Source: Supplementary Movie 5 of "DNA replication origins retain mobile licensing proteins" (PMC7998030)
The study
The authors use purified budding yeast (Saccharomyces cerevisiae) proteins, optical tweezers and confocal microscopy to study how the proteins that load the MCM replicative helicase behave on single DNA molecules. No cells are filmed.

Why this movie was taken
ORC, Cdc6 and Mcm2-7/Cdt1 were incubated with 21.2 kbp DNA containing an artificial origin, in ATP for 30 min in bulk. The DNA was then held between two beads under 2 pN tension and given a high-salt wash. The movie follows foci of MCM remaining after the wash, at long time intervals; the text says imaging at this rate was done in high-salt buffer. Red is JF646 dye on the Mcm3 subunit of MCM; the DNA itself is not labelled and runs horizontally. Foci are described as containing 1 or 2 MCM. Dyes can bleach during imaging. Single panel, one confocal scan every 120 s, printed clock 0 to 4080 s. Scale bar 500 nm.

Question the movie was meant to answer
Do the MCM foci change position along the DNA over tens of minutes, and if so, by how much?

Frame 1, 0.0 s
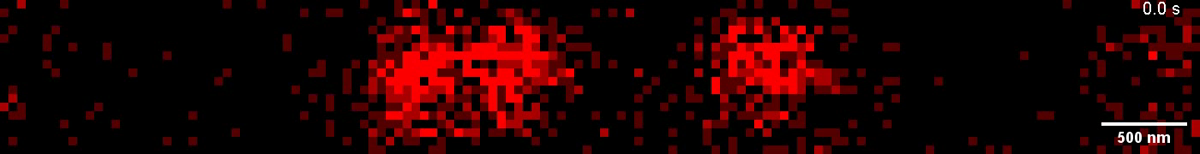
MCM is the core of the replicative helicase. In budding yeast, ORC and Cdc6 bind origin DNA and recruit Mcm2-7/Cdt1, and the ring opens and closes around the duplex. Other work shows that ATP hydrolysis allows a second ring to join head to head, giving an inactive double hexamer that encircles double-stranded DNA. High salt strips off ORC, Cdc6 and incompletely loaded MCM, whereas a closed ring resists because it is topologically trapped. Nothing here should activate the helicase, since the firing factors and kinases are absent, so any movement along DNA would be passive sliding driven by thermal motion rather than unwinding. The experiment asks how far such rings slide over an hour.

At the start, Mcm3 signal marks three places on the unlabelled DNA: two foci so close that their blurred images merge, roughly 0.55 µm apart, and a third about 1.5 µm beyond. At 2 pN those gaps are roughly 2 and 5 kbp, so at most one of these positions can be the single artificial origin; the others are probably loading at other sequences or rings that slid earlier. Surviving the wash suggests that these are loaded MCM. Brightness alone cannot tell me here whether each focus holds one or two, and a single frame says nothing yet about mobility.

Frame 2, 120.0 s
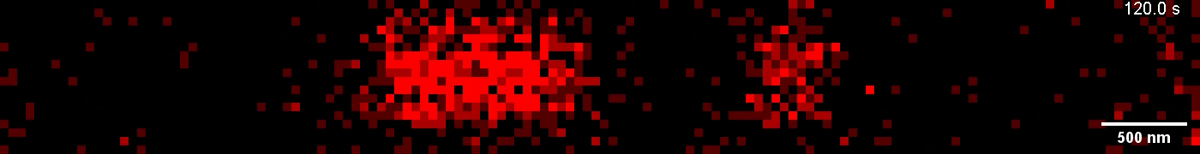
All three Mcm3 positions stay occupied two minutes on, as expected for rings topologically held on the duplex in high salt. The solitary focus changes most: its signal falls to roughly half while the neighbouring pair gets no dimmer, so a general loss of focus or illumination is unlikely. One of two labelled MCMs there may have gone dark, which would suggest that this focus began with two. The usual cause would be dye bleaching, with the protein still on the DNA; loss of a ring is possible, and this frame cannot separate them.

The solitary focus also sits about 0.13 µm farther from its starting point, a few hundred base pairs. Both members of the pair have moved the same way by about 0.05 µm, so part of this may be DNA or bead drift rather than sliding. Although the pair's brighter images blend more, their fitted centres remain about 0.55 µm apart, so these two MCM positions have not approached one another. No long-range movement is evident.

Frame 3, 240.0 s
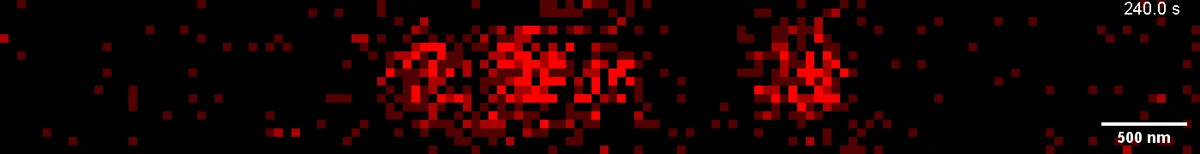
MCM stays on the duplex at all the earlier positions, but the close pair has lost more than a third of its Mcm3 signal, while the solitary focus holds its reduced brightness. Most of the loss is at the outer member, which falls by about 60%, so a dye there has probably bleached, as proposed for the solitary focus. Blinking or ring loss remains possible, though a closed ring should resist the salt.

The outer member of the pair is now dim and distinct, still about 0.6 µm from the brighter inner one. The inner signal has also spread toward the solitary focus, with a faint lobe about 0.45 µm beyond its centre. The solitary focus shifts by less than 0.1 µm, so shared drift does not explain that spread. A ring may have slid 1–2 kbp away from a group that held more than one MCM, but with so few photons the lobe must persist before I count it as a separate MCM.

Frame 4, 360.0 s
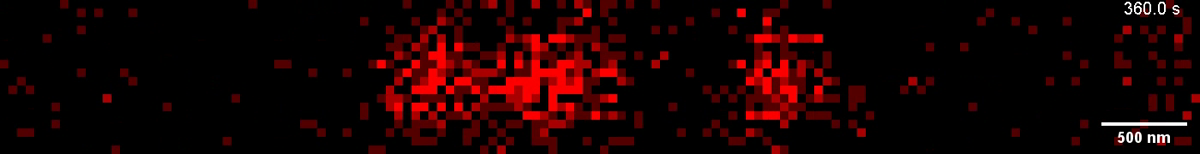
MCM remains on the duplex at all three positions six minutes into the movie, and none has made a long excursion. The solitary focus moves most: its Mcm3 signal keeps roughly the same strength but sits about 0.15 µm closer to the pair, around 500 bp, roughly reversing its earlier outward step. The pair moves slightly the opposite way, so drift of the whole DNA cannot explain this. The shift is also too large for localisation error, which is about 0.02 µm at this brightness. A ring sliding passively along the duplex fits, but stretch fluctuations of the DNA at 2 pN could contribute, so one step does not settle it.

The pair keeps its spacing of about 0.6 µm. The lobe I raised at 240 s no longer stands apart; signal still extends toward the solitary focus but merges with the inner member, which weakens the case for a separated ring. The outer member has regained some signal, so its dimming at 240 s was at least partly photon noise or dye blinking, not permanent bleaching or MCM loss.

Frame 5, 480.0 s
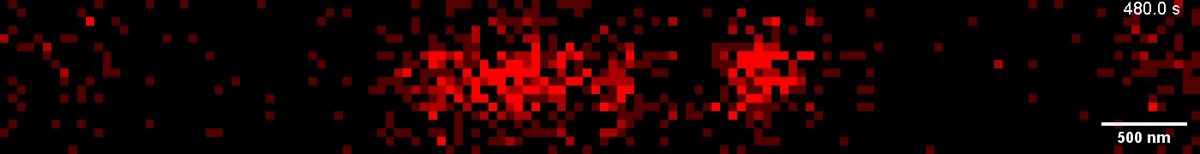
Part of the MCM near the close pair now appears to sit apart from the rest, which revives the idea that a ring has slid away from a group holding more than one. A faint Mcm3 lobe stands about 0.55 µm from the pair's inner member, on the side facing the solitary focus, close to where I saw one at 240 s. I discounted it too readily at 360 s, when it may simply have lain too close to the inner member to resolve. It is still dim, so a few more frames must confirm it.

The inner member and the solitary focus both sit about 0.1 µm further toward the outer side, but the outer member and the lobe do not follow and, if anything, move slightly the other way. The pair's spacing falls from about 0.6 to 0.5 µm. Drift would carry all the foci together, so small independent slides fit better, although the inner member and lobe overlapped so much at 360 s that their own steps are uncertain. The solitary focus keeps similar brightness, with no sign of further bleaching or MCM loss.

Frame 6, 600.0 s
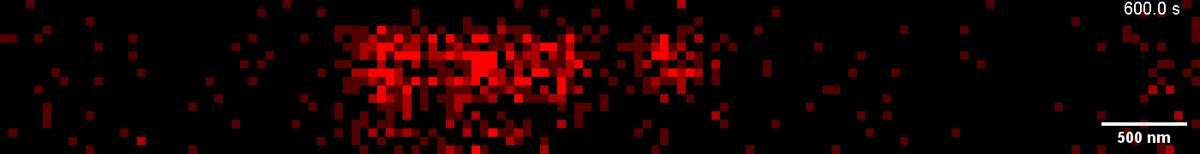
The solitary MCM has probably made its largest slide so far, toward the pair, by about 0.3 µm or 1 kbp. Its gap to the inner member shrinks from about 1.4 to 1.1 µm. All the foci also step roughly 0.25–0.3 µm or more toward the outer side. Rings on separate stretches of duplex are unlikely to slide so far together, so the shared part is best read as DNA or bead drift, and only the remainder as sliding. A fall in tension could also shorten gaps, but the pair keeps its spacing of about 0.5 µm, which argues against uniform relaxation.

The lobe beside the inner member is no brighter but now lies closer to it, about 0.4 µm away. This repeated appearance strengthens the case for a separate MCM, probably mobile too. The solitary focus dims by about half while the summed signal of the others hardly changes: bleaching, blinking and ring loss all fit, though its remaining signal shows that some MCM stays bound.

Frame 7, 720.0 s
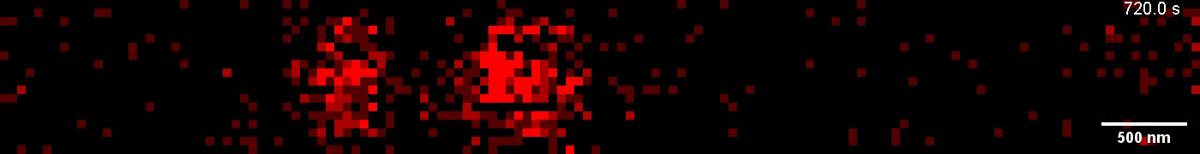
The MCMs have regrouped more in these two minutes than in any earlier interval. The pair's spacing, about 0.5–0.6 µm until now, widens to nearly 1 µm as the outer member shifts roughly 0.25 µm outward while the inner signal stays put or moves the other way. Drift cannot move foci in opposite directions, so more than 1 kbp of relative sliding is likely, unless the signals have exchanged identity between scans. The inner member and its lobe no longer resolve and form one compact, bright group.

No Mcm3 signal remains at the solitary position. That MCM could have slid about 0.7–0.9 µm, over 2 kbp, into the group, continuing its approach at 600 s; closed rings could meet there but not pass. The group's signal argues against this: it is no greater than that of the inner member and lobe together in the previous two scans, so those two alone account for it. Bleaching of the solitary MCM's last dye, after the earlier dimming, fits better, and dissociation is possible. A ring that darkened first and then slid in would go unseen.

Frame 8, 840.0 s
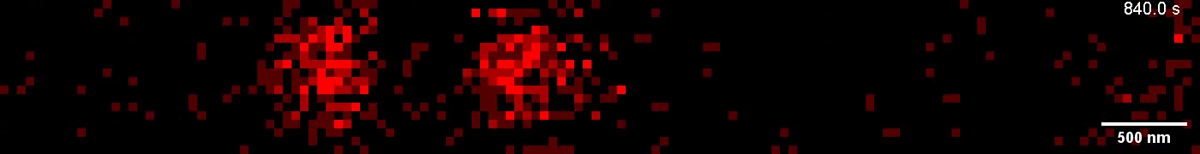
The two remaining MCM groups stay bound and apart. Their separation grows slightly again, from about 0.9–1.0 µm to 1.1–1.2 µm, or by several hundred base pairs at this tension. The outer MCM accounts for most of this, shifting about 0.1–0.15 µm further outward while the inner group barely moves. Because the wider spacing persists in a second scan, the change at 720 s was more than localisation noise. Slow thermal sliding of closed rings fits; the latest step is modest but still several times the localisation error of about 0.02 µm.

The inner group loses its intense core and some Mcm3 signal, while the outer focus is somewhat brighter. Bleaching or blinking could dim the inner group, but the outer gain also keeps open the possibility that I mismatched members during the 720 s regrouping. The solitary position stays empty, making a brief blink less likely. The dimmer inner group lends no support to that MCM having joined it, but cannot rule it out.

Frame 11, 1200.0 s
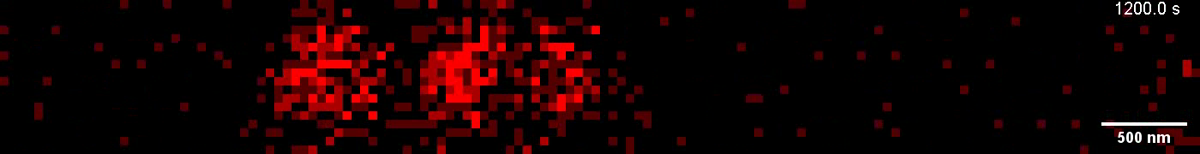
The inner MCM group comes apart, suggesting that it held at least two separately mobile MCMs. For four minutes both groups held station about 1.1 µm apart, each within 0.02–0.04 µm, so the widening seen by 840 s was not a steady trend. Between 1080 and 1200 s, the inner Mcm3 signal resolves into a brighter focus about 0.35 µm nearer the outer MCM and a dimmer one about 0.25 µm the other way. They now lie roughly 0.6 µm, or 2 kbp, apart. The outer MCM hardly moves, so drift cannot explain this; nor would free MCM be expected to land after the wash.

The brighter focus keeps about as much signal as the whole group had, so the dimmer one may instead be an MCM whose dye was dark and has recovered. The outer MCM also brightened by about a third, however, and an overall gain in signal would reconcile the numbers with a split. In either case the brighter MCM moved by about 1 kbp. This shift after a long pause fits thermal sliding better than directed translocation. The spacing resembles that of the earlier inner member and its lobe. Whether the lost solitary MCM is part of either focus remains unknown, and this split must persist in later scans.

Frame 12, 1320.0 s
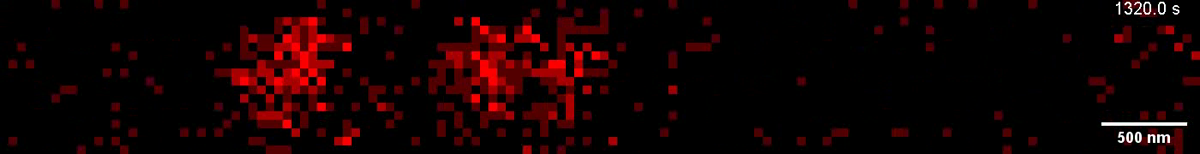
The inner MCM now appears to slide back toward its dimmer neighbour, partly reversing the split seen at 1200 s. Its Mcm3 signal shifts about 0.15 µm, or some 500 bp, away from the outer MCM, while the dim focus stays nearly in place, so their gap narrows from about 0.6 to 0.45 µm. The outer MCM moves about 0.2 µm the other way, widening its gap to the inner MCM from about 0.8 to 1.1 µm. Drift would move all three together, and a tension change would widen or narrow both gaps. Back-and-forth thermal sliding of closed rings fits better, and each step is several times the 0.02–0.04 µm scatter the foci showed while resting between 840 and 1080 s.

The two inner maxima still show but now blend, giving the split only partial support. The inner MCM's signal is also weaker and more spread out, with a faint skirt toward the outer MCM. Bleaching, blinking or movement during the scan could cause this; ring loss is not shown.

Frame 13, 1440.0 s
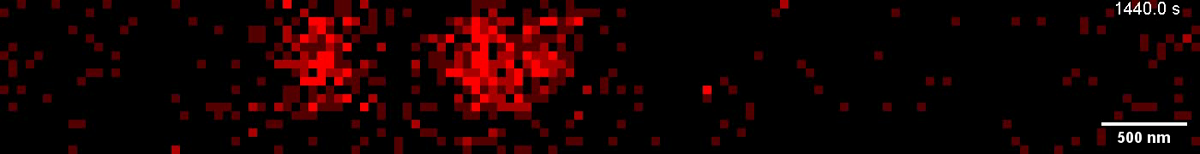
The MCMs close up again, as rings wandering back and forth on the duplex would. The outer MCM steps about 0.17 µm, roughly 500–600 bp, toward the inner group, nearly undoing its outward step at 1320 s. The inner MCM hardly moves, so drift of the whole DNA is a poor explanation. The dimmer inner MCM also seems to approach its neighbour, and the two signals now merge into one broad group with only a shoulder on the far side, perhaps 0.3–0.35 µm away. Both gaps shrink, so a small drop in tension could contribute. The outer MCM's step is well above localisation error, but the overlap leaves the dim MCM's approach uncertain.

The inner group's Mcm3 signal is stronger than at 1320 s, so its weakening then was probably blinking, photon noise or movement during the scan rather than permanent bleaching or ring loss. Two closely spaced MCMs remain likely, but this frame cannot count them. The solitary position stays empty.

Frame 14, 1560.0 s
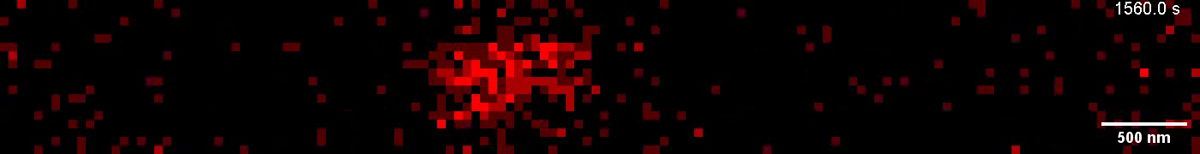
The outer MCM is no longer detected, after staying bound and visible for 24 minutes. Its Mcm3 signal drops to background in one interval, with no dim remnant, while the inner group stays in place. Loss of focus or DNA breakage would probably have affected both. All-at-once loss fits bleaching of a single remaining dye, leaving an invisible ring on the duplex; loss of the ring itself or a long blink is also possible. If dark MCMs do persist, they could still block the visible ones from sliding past.

Sliding into the inner group is the less likely explanation: the ring would have had to cover about 1 µm, over 3 kbp, in two minutes, several times its recent steps, and the inner signal is no brighter, perhaps slightly weaker.

The inner group still looks elongated along the DNA, with two blended maxima about 0.4 µm apart. This supports two closely spaced MCMs, but they show no clear new movement.

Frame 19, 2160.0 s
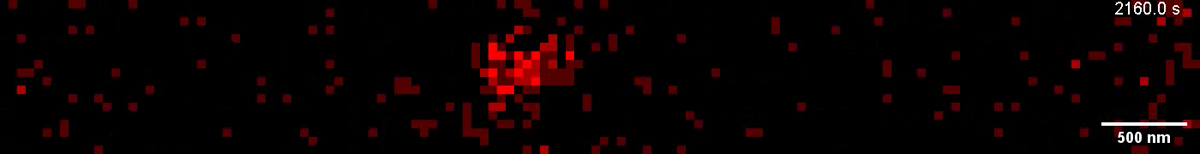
Another MCM appears to go dark abruptly, leaving one visible position on the duplex. Until 1920 s the two inner MCMs stayed close together and their Mcm3 signal stayed broad; two maxima about 0.45 µm apart were clear at 1680 s, then blended, with no net sliding. By 2040 s the total signal had fallen by roughly half and become compact. It stays that way at 2160 s, so this is not one-scan flicker.

Two rings sliding together would narrow the signal but should keep its brightness, so loss of one emitter is more likely, probably by bleaching; ring loss or a long blink is possible. The survivor lies roughly midway between the former maxima, so whichever MCM it is may also have slid 0.2–0.25 µm, around 700 bp. With no second visible MCM as a reference, however, drift of the DNA can no longer be separated from sliding. The compact signal could still hold one MCM or two.

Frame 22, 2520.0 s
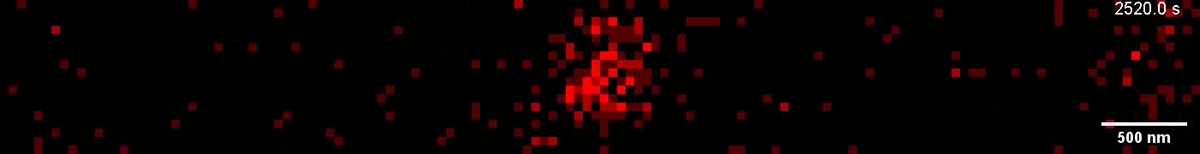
The surviving MCM stays on the duplex and is displaced by its largest net amount since it became the only visible focus: nearly 0.5 µm along the DNA, or roughly 1.6 kbp, in six minutes. The movement is uneven, with a step of about 0.25 µm by 2280 s, little movement until 2400 s, then a step near 0.2 µm by 2520 s. A step-pause-step pattern fits thermal sliding of a closed ring. Two steps in the same direction do not show directed motion, since a random walk often produces them, and no helicase-activating factors are present.

Bead or DNA drift remains a serious alternative, because no second MCM marks the DNA frame. The Mcm3 signal also shifts about 0.07 µm sideways during the last step, but it wavers across the DNA by 0.04 µm even during the pause, so this sideways motion does not identify drift.

The signal fluctuates without another sustained loss, so no further bleaching or ring loss is evident, and the earlier dark positions have not reappeared.

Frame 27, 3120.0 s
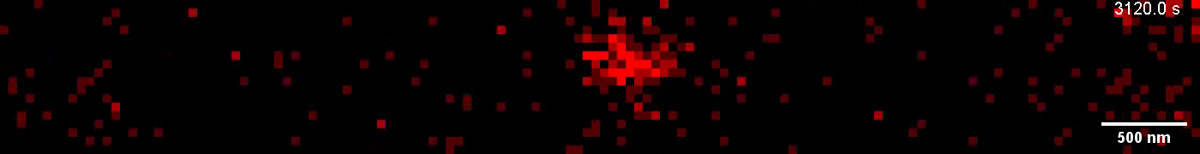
The surviving MCM remains bound but stays local for these ten minutes, shifting a net 0.15 µm along the DNA, about 500 bp, compared with nearly 0.5 µm in the previous six. It wavers: just under 0.1 µm one way by 2640 s, some 0.2 µm back the other way by 2760 s, then smaller reversals. This does not continue the earlier displacement at the same pace, which argues against steady directed translocation and against constant drift. A closed ring sliding thermally would show such lulls and reversals. Only the 0.2 µm step stands well clear of scan-to-scan scatter, and without a second visible MCM, irregular bead or DNA motion remains possible.

The Mcm3 signal fluctuates without a lasting drop and never resolves into two, so no further bleaching or ring loss is evident. The earlier positions have stayed dark for many scans, making long blinks there still less likely; permanent bleaching or ring loss fits better.

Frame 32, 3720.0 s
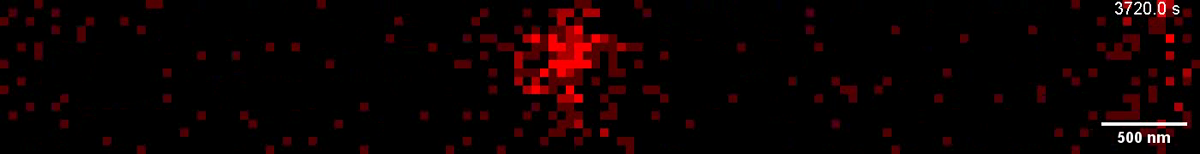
The surviving MCM leaves its local stretch and moves a net 0.35–0.4 µm along the duplex, roughly 1.3 kbp in ten minutes, more than twice its net shift in the previous ten and in the opposite direction. The movement is uneven: about 0.1 µm over the first four minutes, a step near 0.17 µm by 3480 s, a pause until 3600 s, then a step of about 0.1 µm by 3720 s. These exceed localisation error. Alternating local and longer spells suit a thermally sliding closed ring; one such run does not show directed motion.

DNA or bead drift still has no internal reference. A weak haze at one end of the DNA, probably from a bead, shows no obvious matching shift, but it is too diffuse and variable to distinguish drift from sliding.

The Mcm3 signal shows no lasting fall, so no further bleaching or ring loss is evident. It also spreads across the DNA axis, more likely from DNA wobble or defocus than from a second MCM.

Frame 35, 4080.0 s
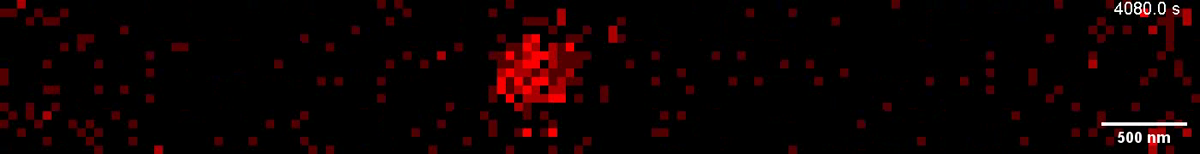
The surviving MCM is still on the duplex after 68 minutes in the trap, as expected for a closed ring that high salt cannot strip off. It moves a net 0.15–0.2 µm along the DNA in these six minutes, roughly 600 bp. The main movement is a step of about 0.25 µm between 3840 and 3960 s, with only small shifts before and after, so the new position roughly holds in two scans. This repeats the earlier pattern of pauses and modest steps, fitting thermal sliding.

The faint haze at the end the MCM moves away from varies from scan to scan as much as any drift would be expected to change it, so it gives no firm reference for separating DNA or bead drift from sliding.

The Mcm3 signal dips at 3960 s, then recovers as a compact focus, showing no lasting bleaching or ring loss. Overall, the movie supports MCM relocating by hundreds of base pairs to about 2 kbp over tens of minutes; the best evidence is the early changes in spacing between foci.

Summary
MCM rings that have closed around duplex DNA are topologically trapped, so they resist a high-salt wash that removes ORC, Cdc6 and incompletely loaded MCM. Without firing factors, they should move only passively. Mcm3 signal first marked a close pair and a solitary focus about 1.5 µm away. A dim lobe beside the pair, resolved at 240, 480 and 600 s, probably was another MCM. By 600 s the solitary focus was about 0.3 µm nearer the pair; by 720 s its position was empty. The remaining group gained no matching signal, so bleaching or ring loss fits better than a visible MCM sliding in. The pair's spacing widened from about 0.55 to 0.95 and then 1.1–1.2 µm, and held there for four minutes. At 1200 s the inner group resolved into two, which approached again by 1440 s. Abrupt losses by 1560 and 2040 s, from bleaching or ring loss, left one visible focus. It wandered over about 0.65 µm, yet at 4080 s lay within 0.1 µm of its 2160 s position.

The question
Yes for relative movement, with limits on whose movement it was. Changing gaps between foci show that some MCMs probably moved relative to one another by 0.3–0.6 µm, about 1–2 kbp, over minutes to tens of minutes. The frames at 600, 720, 840, 1200 and 1320 s show this best, because shared drift cannot change spacing and the foci scattered by only 0.02–0.04 µm when at rest. Drift does occur: all foci stepped the same way at 600 s. Identities become uncertain when signals merge, and a slide of over 2 kbp by the solitary MCM is not supported by the signal. After 2040 s, the survivor moved about 0.13 µm (rms) per two minutes and ranged over about 2.2 kbp, but it lacks an internal reference, so drift could contribute. Comparing 2160 with 4080 s shows almost no net displacement, which fits slow, undirected wandering. One molecule cannot give a reliable diffusion coefficient.

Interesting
First, signal that began as one group resolved into separate foci at 240, 480 and 1200 s. Some multi-MCM foci may therefore be neighbouring, independently mobile rings rather than one tightly joined double hexamer; elsewhere, wild-type double hexamers once formed stayed joined while watched (PMC6701924). I am moderately confident at 1200 s, where recovery of a dark dye is the main alternative for the dimmer focus. Two-colour Mcm3 labelling and an MCM interface mutant would test this.

Second, this wandering is slow. In another high-salt study most MCM double hexamers stayed put at the origin and about 1% slid, with a mean of about 19 kbp²/s (PMC8961423), thousands of times faster than the survivor here would imply. Rings may grip DNA most of the time and slip only occasionally, or unseen dark rings may hinder them. Confidence is low, since a random walk plus drift looks similar. Tracking many MCMs against fixed DNA fiducials, at different salt and tension, would test it.

Third, about five single-dye-sized losses occurred in the first 18 scans, whereas in Supplementary Movie 4 dyes of similar brightness per scan lasted roughly 60 to 190 scans. Some losses here may thus follow elapsed time rather than exposure, as ring release or slow dye damage would. Confidence is low with one companion trace. Varying the interval between scans would separate exposure from time, and dual-labelled MCM would show whether both dyes vanish together.

Fourth, MCM occupied at least three positions, although the DNA carries one artificial origin. Rings may have loaded elsewhere, as others have seen in vitro (PMC8961423), or slid during the bulk incubation. Shorter loading times, origin-mutant DNA and a roadblock beside the origin would separate these.

